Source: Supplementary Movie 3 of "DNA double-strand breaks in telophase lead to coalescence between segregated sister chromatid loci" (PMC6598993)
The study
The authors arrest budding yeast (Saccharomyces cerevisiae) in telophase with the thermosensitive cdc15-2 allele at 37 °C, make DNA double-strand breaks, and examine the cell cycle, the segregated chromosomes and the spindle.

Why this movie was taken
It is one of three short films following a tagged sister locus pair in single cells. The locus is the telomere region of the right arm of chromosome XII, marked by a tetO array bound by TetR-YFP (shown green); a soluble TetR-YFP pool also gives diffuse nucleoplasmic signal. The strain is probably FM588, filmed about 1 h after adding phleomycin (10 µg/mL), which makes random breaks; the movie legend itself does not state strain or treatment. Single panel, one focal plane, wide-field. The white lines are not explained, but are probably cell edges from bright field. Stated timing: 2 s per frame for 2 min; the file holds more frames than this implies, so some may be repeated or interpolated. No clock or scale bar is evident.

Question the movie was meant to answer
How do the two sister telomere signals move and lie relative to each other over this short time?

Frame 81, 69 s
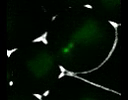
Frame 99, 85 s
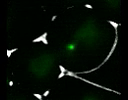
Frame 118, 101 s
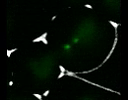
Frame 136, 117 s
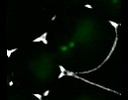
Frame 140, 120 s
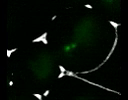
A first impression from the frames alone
Two sister telomeres become one brighter focus for about 10 s, and that focus moves as a unit. Frames: two blurred foci at 82 s become one compact focus by 85 s. It is brighter than either focus just before, although the nucleoplasm is fading. It stays single at 89 s and moves roughly 0.4 µm (if the body is 5 µm wide) away from the curved wall by 92 s, lengthening just before it splits. Inference: the gain in brightness favours superposition of two arrays over loss of one, and joint movement is more than a static crossing in projection would give. This could be a transient sister contact after segregation, in a state where sisters should be in separate nuclei. Chance overlap inside a narrow bridge is not excluded.

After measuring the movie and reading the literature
Two separated sister telomeres briefly meet, then part
In one damaged yeast cell stalled late in division, the two copies of a chromosome end come together into a single spot for about ten seconds and then separate, which the authors already describe and very probably plot; whether the two ends really touch cannot be told from this film.

What could not be shown comes first. This is one event in one cell, filmed in a single plane. It cannot tell touching from overlap in depth, and the time the two telomeres stay together is no longer than independent confined motion can explain: a like-for-like simulation gives an overlap that long in 5-40% of movies, depending on distance threshold and fit. An earlier, more favourable figure compared unequal rules and is withdrawn.

What is seen is sound. The file holds 59 real acquisitions, and the telomeres appear as one spot in five of them, about 10 s, frames 97-108. Outlines stay still. The spot is round in only one acquisition; later ones keep a tail. The pair then reopens to about 13 px.

Does the spot hold both arrays? Peak brightness does not tell, since the brighter telomere alone was as bright earlier. Background-corrected flux exceeds the brighter telomere at neighbouring times in 5 of 5 acquisitions, with mean 88-94% of the two-spot sum; but 4 of 5 fall below that sum and the last two reach only 79-86% of it. Movie 1, where two spots merge for good, shows the same pattern: single spots 3507-4870, merged about 6700-6970, sum 7743-8669. Two superposed arrays are therefore likely. The spot moves 4.6 px (0.4-0.55 um) as one, but in ordinary-sized steps, and the telomeres share some motion even when apart, so joint movement adds little.

Merging into one focus appears in 2 of 3 other movies opened (Movies 1 and 2, both lasting); Movie 8 could not be scored. There is no mock telomere film, though 0 of 10 mock traces in Figure 3c come near zero.

The source paper already reports the event. Its legend says both telomeres get together and then quickly split apart, and Movie 1's legend notes that merged telomeres move together. The cyan trace of Figure 3c falls to zero at 82-84 s and recovers by about 94 s; it follows my separations at r = 0.95, against 0.43 and 0.50 for two decoys, so this cell is very probably plotted. Figures 2, 4 and 7 and Supplementary Figures 4 and 8 show related distances, mutants and I-SceI breaks. Two later papers cite the coalescence.

Conclusion: a real event, already in the source paper, with contact and cause untested. Z-stacks or two-colour arrays would settle contact.

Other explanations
1. Chance overlap in a narrow bridge or in projection: about 40%, not excluded. For: dwell is compatible with independent confined motion; the foci share some motion even when apart (step correlation 0.33 axial, 0.26 lateral, n=40), so joint movement is not specific; residual tail at frames 101-108. Against: only weak, 5% at the 6.3 px threshold; the paper says coalescence outlasts Brownian motion, for its set of cells.
2. One array lost from focus: about 8%. For: merged flux falls short of the sum in 4 of 5 points. Against: 5 of 5 exceed the brighter focus alone nearby in time; the true merge in Movie 1 shows a similar shortfall.
3. Repeated-frame or drift artefact: under 2%.
4. Recoil through leftover DNA links, raised in peer review: a possible cause of approach, compatible with the above, untested here.

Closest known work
PMC6598993 (source; passages, legends and figures opened): same movie, same event, same reading. Left over: only a flux check for two arrays and an inconclusive dwell test, neither a new finding. PMC12604858 (opened at passages): cites sister approach and coalescence after late-mitotic breaks; studies cohesin return, no brief telomere merge in the passages read. PMC11253511 (opened at passages): cites the same coalescence; studies Msc1, no such event in the passages read.

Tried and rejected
Dwell as proof of a bond: rejected, chance gives 5-40% under a like-for-like rule; the earlier 1%, 6%, 20% used 5 points for every threshold and overstated the case at low thresholds. Peak brightness as evidence for two arrays: rejected. Joint movement as evidence of contact: weak. Two-Gaussian fits at frames 15-19 and 22-28 missed the faint focus and were left out of the trace match. Two-Gaussian totals include halo, so apertures were used. Fig. 3c was read by eye, not from source data. The pixel size is uncertain (0.08 or 0.12 um).

